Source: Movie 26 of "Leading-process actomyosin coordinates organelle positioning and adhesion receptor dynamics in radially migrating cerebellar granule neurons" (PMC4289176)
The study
The authors film cultured cerebellar granule neurons from postnatal day 7 mice, migrating along glial fibres, and examine the actomyosin cytoskeleton, organelles and cell-cell adhesion receptors.

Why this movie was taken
It is a computed 3D view with an intensity plot, made from a spinning disk confocal recording of an untreated neuron. RFP-UTRCH-ABD (red) reports stable F-actin; Cadm3-pHluorin (green) reports the adhesion receptor Cadm3 at the cell surface, because pHluorin fluoresces only at neutral pH. One neuron was segmented by a custom algorithm. The grey line approximates its migration vector; black rectangles are selected planes perpendicular to it. Red and green curves above the line show the two fluorescence intensities along the neuron. Other cells are visible in the field. The source recording is stated as one image every 3 min for 42 min, z-stacks 10 µm thick; this file has only 6 frames, with no printed clock or scale bar, so its frame spacing is unsure. The file was matched by number and caption; similar plots exist for other probes.

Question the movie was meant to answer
How are surface Cadm3 and F-actin distributed along a migrating neuron, and how do their profiles compare over time?

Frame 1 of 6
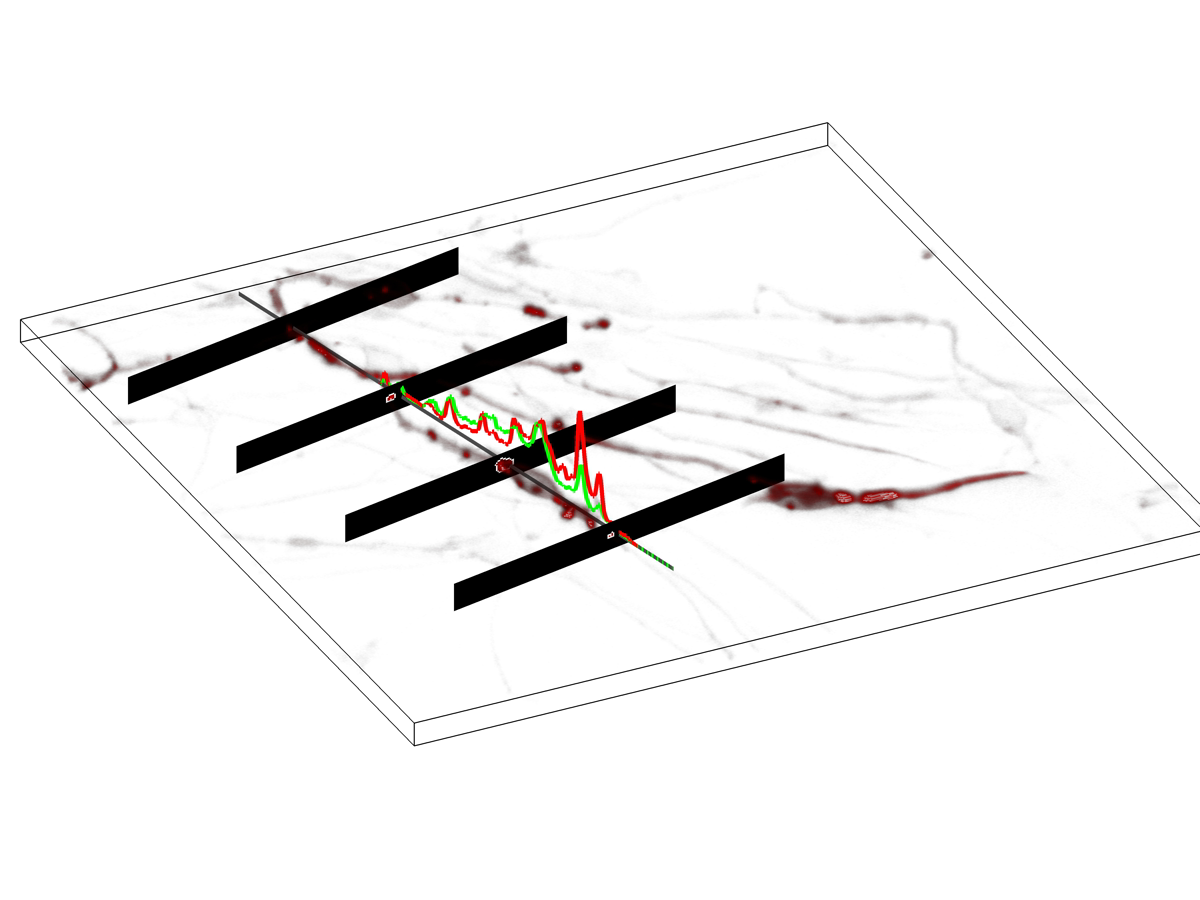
A cerebellar granule neuron migrates along a glial fibre in steps: organelles first enter a swollen proximal part of the leading process, then the nucleus and soma follow (PMC5331215). Actomyosin in that region helps pull, while adhesion receptors such as Cadm3 must grip the substrate and release it in turn. Cadm3-pHluorin reports receptor exposed at the surface, since acidic vesicles quench it, and UTRCH-ABD binds stable F-actin. The movie asks whether the two are concentrated at the same places. The two curves appear to be exchanged: in the companion recording of this cell, the curve assigned here to F-actin follows Cadm3 and the other follows F-actin. I name each by the probe it follows.

At this moment the two are partly matched. The soma lies between the last two planes, where both signals share a peak. In the process beyond the third plane, the leading process of the companion recording, Cadm3 forms discrete peaks at beads, while F-actin runs more evenly and is the stronger curve between them. At the other end, close beside the soma, Cadm3 forms its tallest, sharpest peak over a roughly half-height F-actin peak. This is a receptor-rich cluster on the trailing process. Curve scaling is not given, so shapes compare better than amounts. The beads are probably Cadm3 clusters, though surface exposure alone does not prove adhesion.

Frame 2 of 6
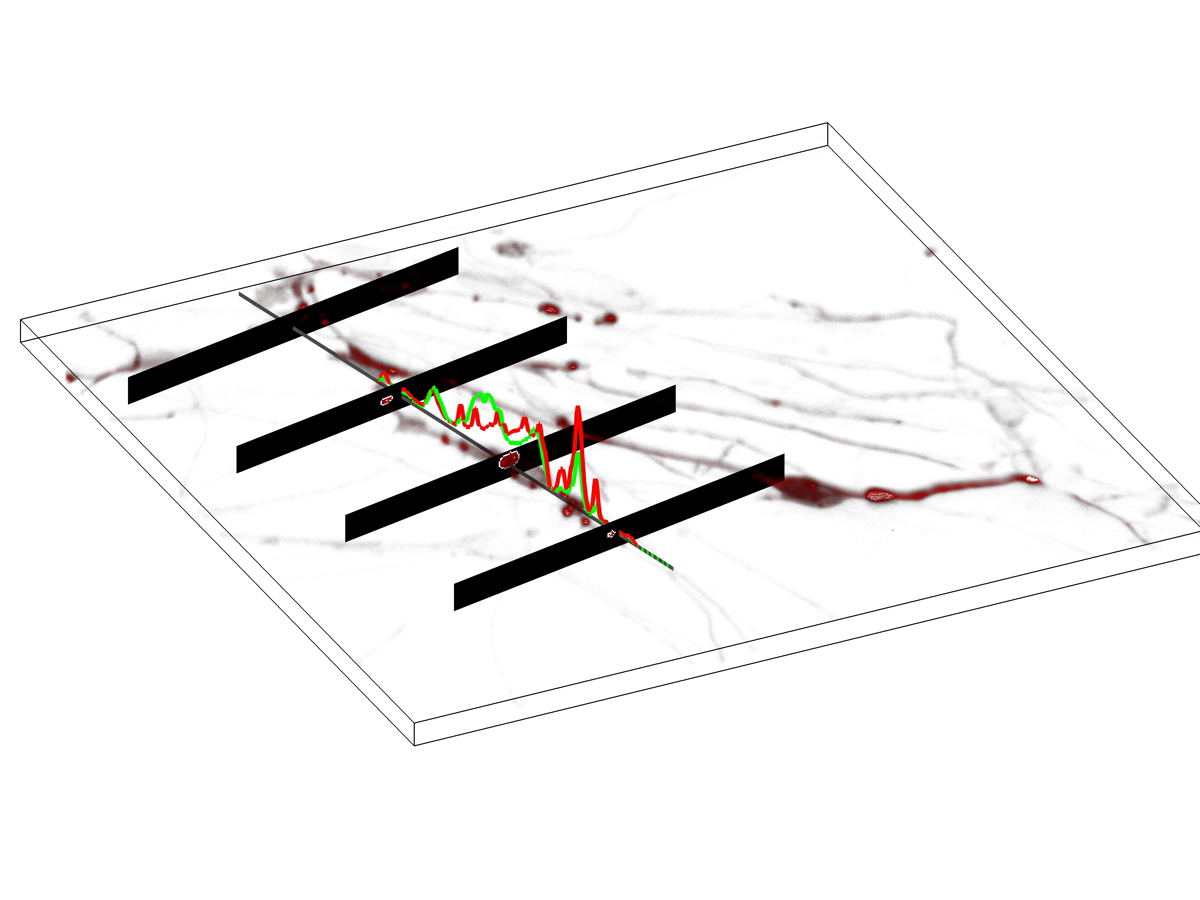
The neuron is building stable F-actin in its leading process just ahead of the soma. F-actin now makes a broad hump, about 10 µm long, just beyond the third plane, while Cadm3 there shows only narrow, lower peaks at puncta. Surface receptor therefore does not simply follow actin or cytoplasmic thickness. In granule neurons the proximal leading process is a known site of F-actin and myosin II activity and of force before the soma moves (PMC5331215), so this hump is probably the contractile region forming, although neither myosin nor force is shown here.

The tall Cadm3 peak stays in nearly the same place behind the soma, again over a smaller F-actin peak, which suggests a lasting receptor-rich site on the trailing process. Both signals drop more deeply between it and the soma, and the neuron's section at the third plane is larger and rounder. The soma has probably edged toward the second plane by a few micrometres, but one interval cannot separate translocation from reshaping. Nearby, another labelled cell has also shifted toward the second plane.

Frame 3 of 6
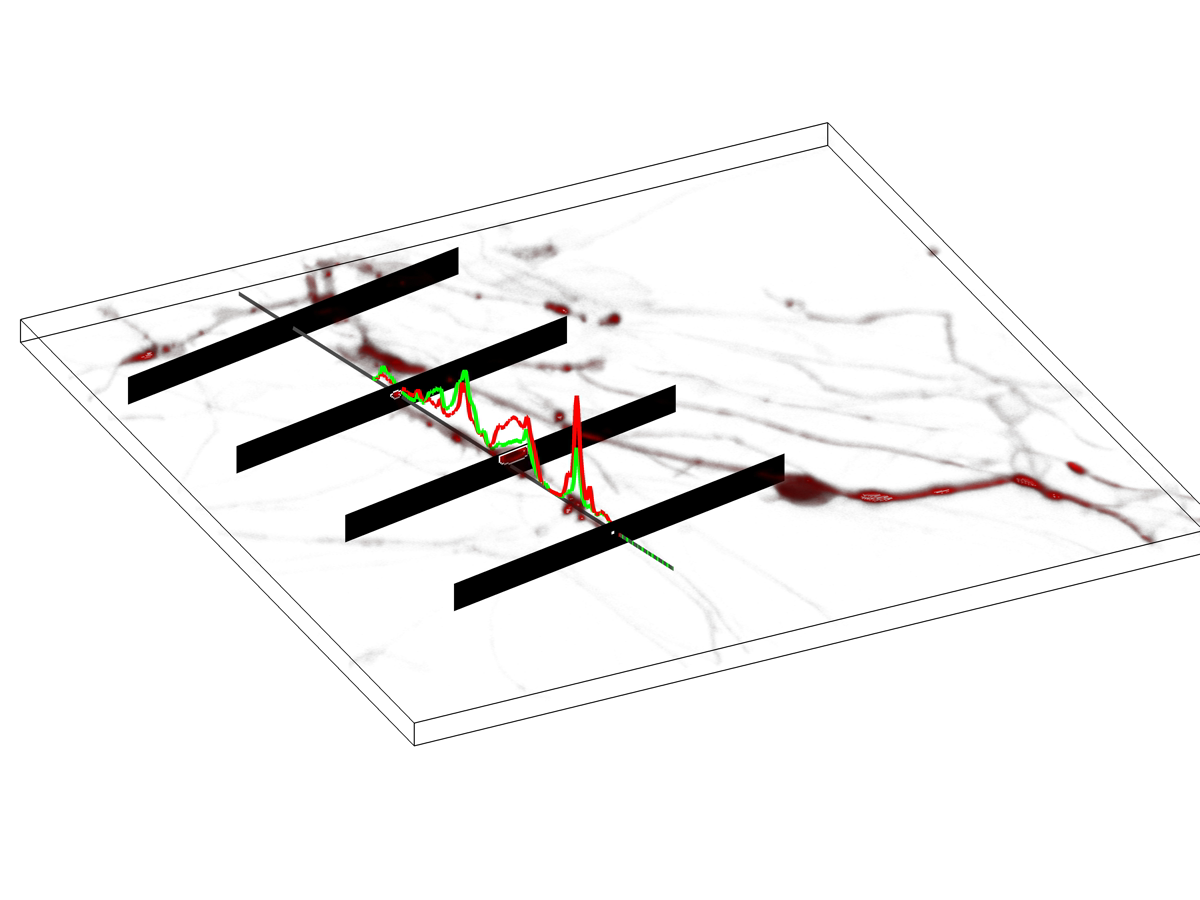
The neuron has shifted its stable F-actin farther forward along the leading process. The broad hump has become a narrower F-actin peak about 7 µm nearer the second plane, and Cadm3 peaks at the same spot. Other work describes myosin-driven actin flow from the proximal to the distal leading process (PMC5331215), which would fit, but local assembly and disassembly would look the same. The process may also have thickened there, which would raise both signals. At the soma the balance is reversed: surface Cadm3 forms a broad crest while stable F-actin is lower, so thickness alone does not set the ratio. Receptor on the large surface of the cell body probably makes that crest.

The soma's rear edge lies about 3 µm closer to the second plane, while the tall Cadm3 peak stays put and the gap between them widens. Behind that peak, the secondary Cadm3 peak shrinks, its beads draw closer and the section at the fourth plane is reduced to a dot. Together this fits a soma edging forward with a thinning trailing process, though the small shift still leaves reshaping possible.

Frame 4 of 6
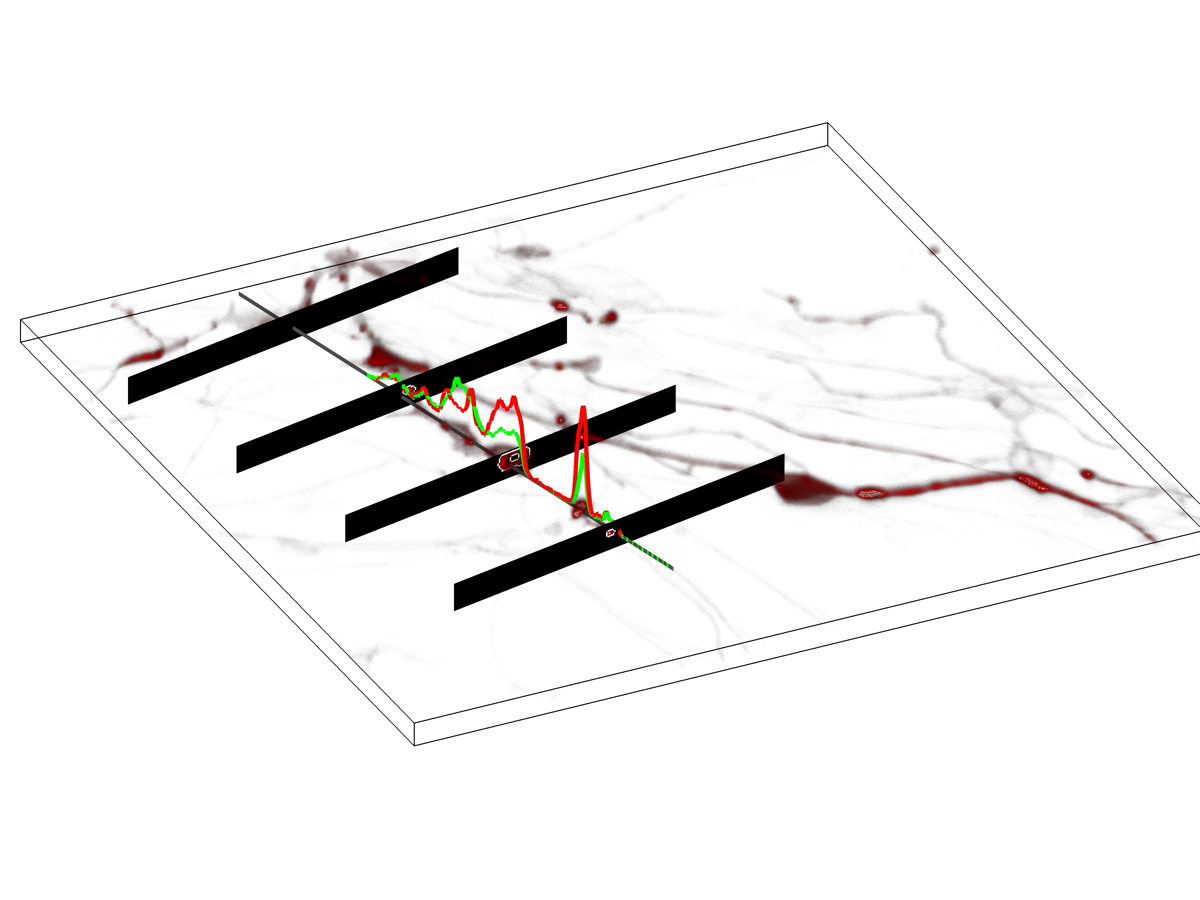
The neuron now keeps its stable F-actin in a swollen stretch of leading process directly ahead of the soma. F-actin crests there between two Cadm3 peaks, and the process is thicker and carries short spikes. Thickening, which I offered for the earlier shared peak, would raise both signals together, so it cannot explain this offset. More likely Cadm3 puncta and actin rearrange partly independently, by membrane trafficking or diffusion on one side and filament turnover or flow on the other. The shape fits the dilated proximal leading process that granule neurons form before the nucleus moves.

The soma's rear edge is about 4 µm closer to the second plane, which strengthens the case for advance that way. Its Cadm3 crest has sharpened into two peaks over a low F-actin plateau, and its section at the third plane is a ring around a dim core. Receptor in the plasma membrane around the nucleus or unlabelled cytoplasm would produce that ring.

Behind it, almost no signal remains along the thin trailing process until the Cadm3 cluster, which persists with F-actin beneath it, its side peaks reduced and its beads more compact. The section at the fourth plane has enlarged again, so the trailing thinning I described was not sustained.

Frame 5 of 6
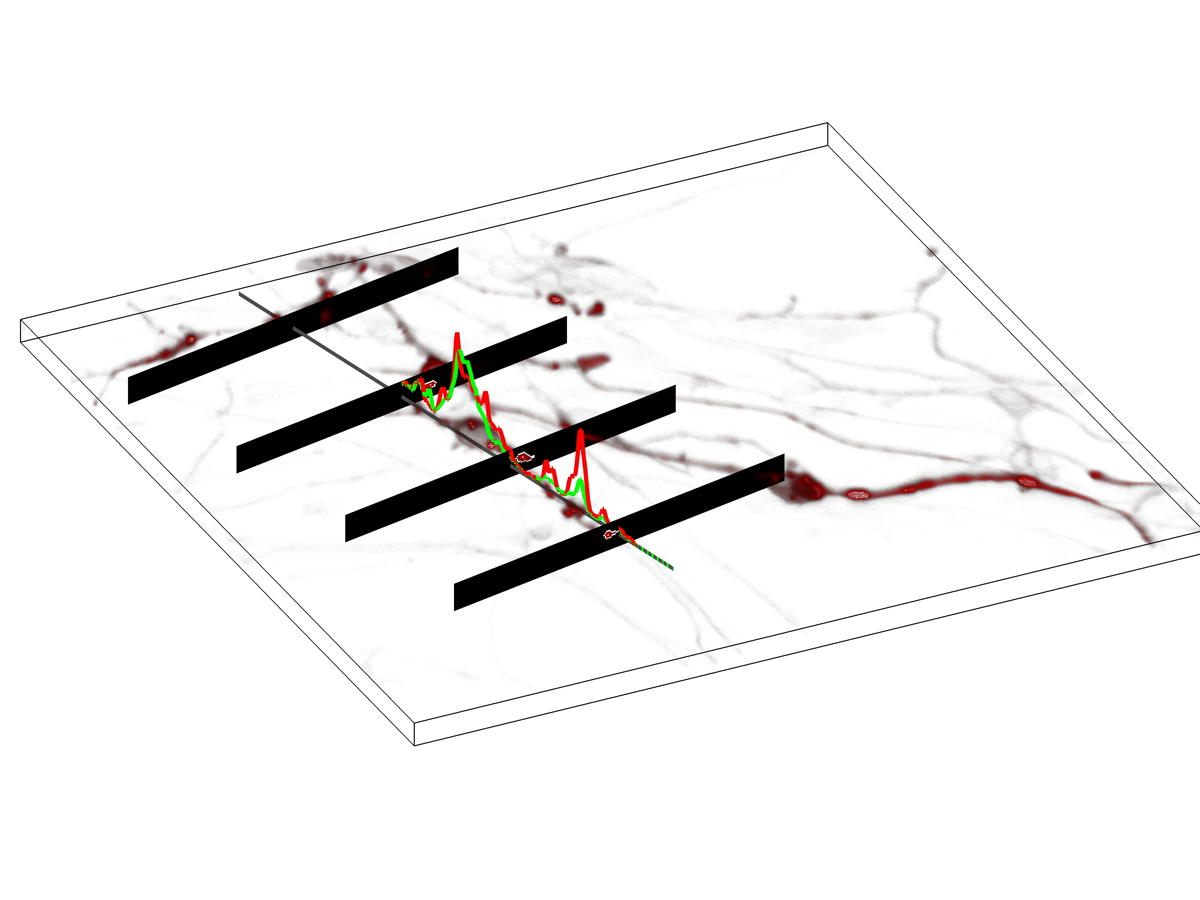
The neuron has moved its soma forward in a larger step, roughly 10 µm, into the actin-rich stretch of leading process. The section at the third plane, previously a large ring, is now small and irregular because the trailing process crosses there. A paler thick body with dense spots lies between the second and third planes. The Cadm3-rich crest has gone from the old site, which now carries little of either signal.

F-actin and surface Cadm3 have come into register in a tall joint peak over the soma's front half. F-actin stays high just behind the crest, and Cadm3 extends farther, as a shoulder over the tapering rear. The peak stands where F-actin crested before, so the soma appears to have advanced into the actin-rich region, bringing its surface receptor with it. Actomyosin there could have pulled it, but force is not reported. The converging neighbour's dense body lies near the second plane, ahead of this peak, so it is unlikely to create it.

Behind the soma, small Cadm3 peaks appear with little F-actin. The persistent rear cluster is lower in both signals, and its F-actin has fallen proportionally more. This suggests the site is weakening, although internalisation of receptor is not shown directly.

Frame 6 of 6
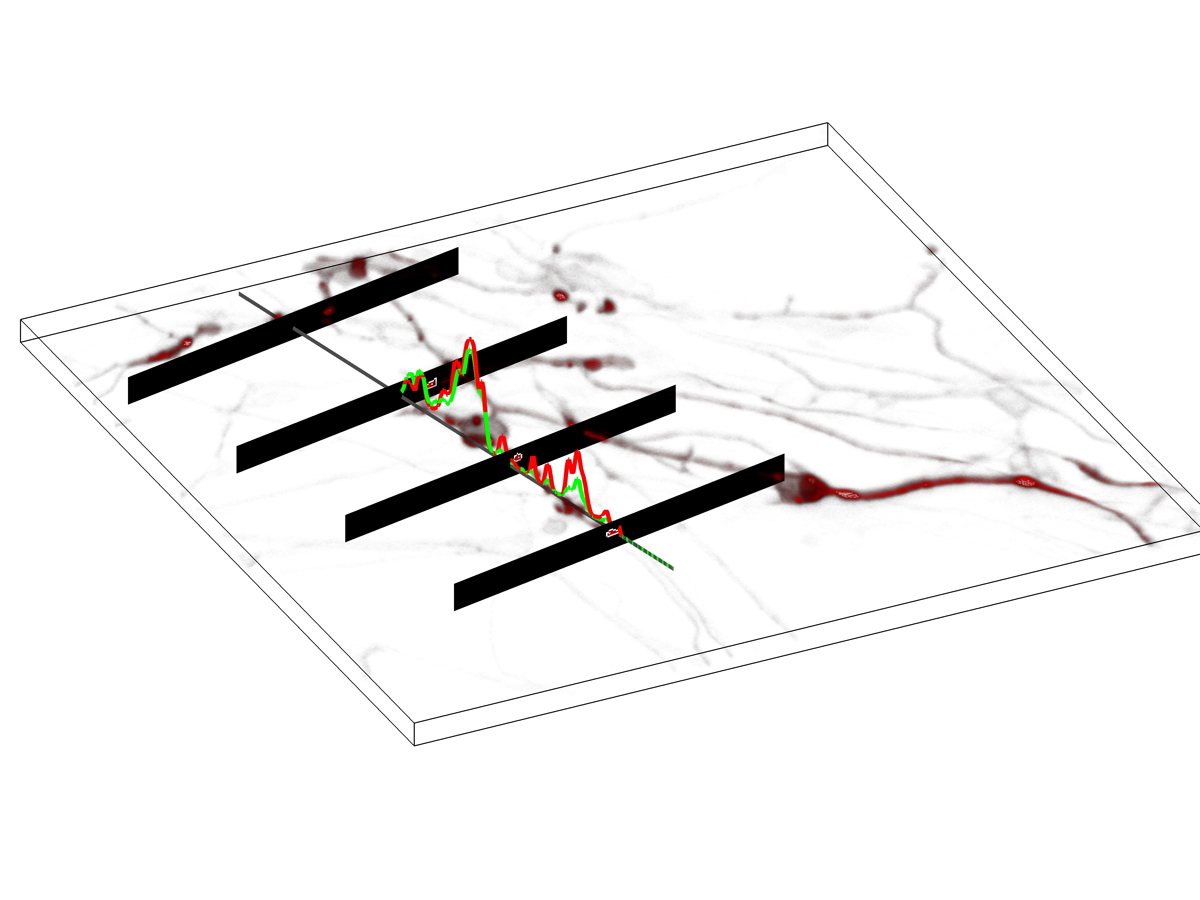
The neuron pauses after its larger step. The soma's front makes little advance while its tapered rear draws in, so the cell body becomes rounder and better defined between the second and third planes; the process behind it stays thin. F-actin and surface Cadm3 share a tall peak, now over the middle of the soma, and both fall steeply at its rear. A dense patch on one flank of the soma adds to that peak. The two profiles are now more alike along the cell than before, mainly because soma and actin-rich region overlap.

Near the second plane, both signals have risen modestly, with F-actin slightly ahead. The leading process may be rebuilding actin there, but the neighbouring cell's body is no longer clear of the plane and could lie hidden behind it, so its signal cannot be excluded.

Behind the soma, the Cadm3 cluster is lower and split, with several small Cadm3 peaks between it and the soma, while F-actin at the cluster is nearly unchanged. Total Cadm3 signal at the cluster falls only slightly, so receptor there seems to spread into separate puncta more than to disappear. Overall, receptor and actin coincide at some sites but vary independently at others.

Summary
A granule neuron migrates along a glial fibre by advancing its soma in steps. Earlier work indicates that actomyosin in the leading process helps pull the soma while adhesion receptors grip and release the substrate. The companion recording of this cell shows that the two plotted curves are exchanged, so each is named here by the probe it follows. Matching the profiles to that recording puts the six frames about 6 to 12 min apart, over about 42 min.

In frame 1, Cadm3 has discrete peaks along the leading process and a tall, sharp cluster on the trailing process, while F-actin runs more evenly. In frame 2, F-actin forms a broad hump just ahead of the soma. By frame 3 it has narrowed, moved forward and peaks with Cadm3; in frame 4 it crests between two Cadm3 peaks in a swollen stretch, while the soma carries strong Cadm3 over a low F-actin plateau. The soma edges forward through frame 4 and takes a step of roughly 10 µm by frame 5, into the place where F-actin had crested. In frame 6 it is rounder and its front has advanced little further. The rear Cadm3 cluster holds its place, shrinks in frame 5, then splits into puncta. Force, gripping and release are not measured here.

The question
The movie answers partly. Surface Cadm3 is enriched in puncta, over the soma and at the trailing cluster; stable F-actin is broader and concentrated ahead of the soma before the step. The profiles coincide at several sites in frame 1, at the process peak in frame 3 and over the soma in frames 5 and 6. They differ at the F-actin hump in frame 2, at the Cadm3-rich soma in frames 3 and 4, and in the offset crests of frame 4. The curves correlate at about 0.7 along the cell in frames 1 to 4, and at 0.85 and 0.94 in frames 5 and 6, as the soma enters the actin-rich region. Unknown scaling, one neuron and possible neighbour signal near the second plane prevent firm statements about amounts or cause.

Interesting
1. Stable F-actin gathers ahead of the soma before the larger step, and the soma then occupies that place. This fits pulling by leading-process actomyosin. The order is fairly sure, the cause is not, with one step seen. Testing could align many steps in time and release the actin region locally by laser ablation.

2. The rear Cadm3 cluster stays put as the soma leaves it, then splits, with puncta along the trailing process. It could be a trailing adhesion coming apart or receptor left on a stable swelling. I am fairly sure it persists, but unsure of its function. Laser ablation would test whether it restrains the soma, and photoconverted Cadm3 would show whether puncta come from it.

3. The soma is rich in surface Cadm3 relative to F-actin before the step, but has a joint peak afterward. The soma probably moved into existing actin, though new assembly around it is possible. Confidence is moderate. Photobleaching or photoconverting F-actin ahead of the soma would separate these.

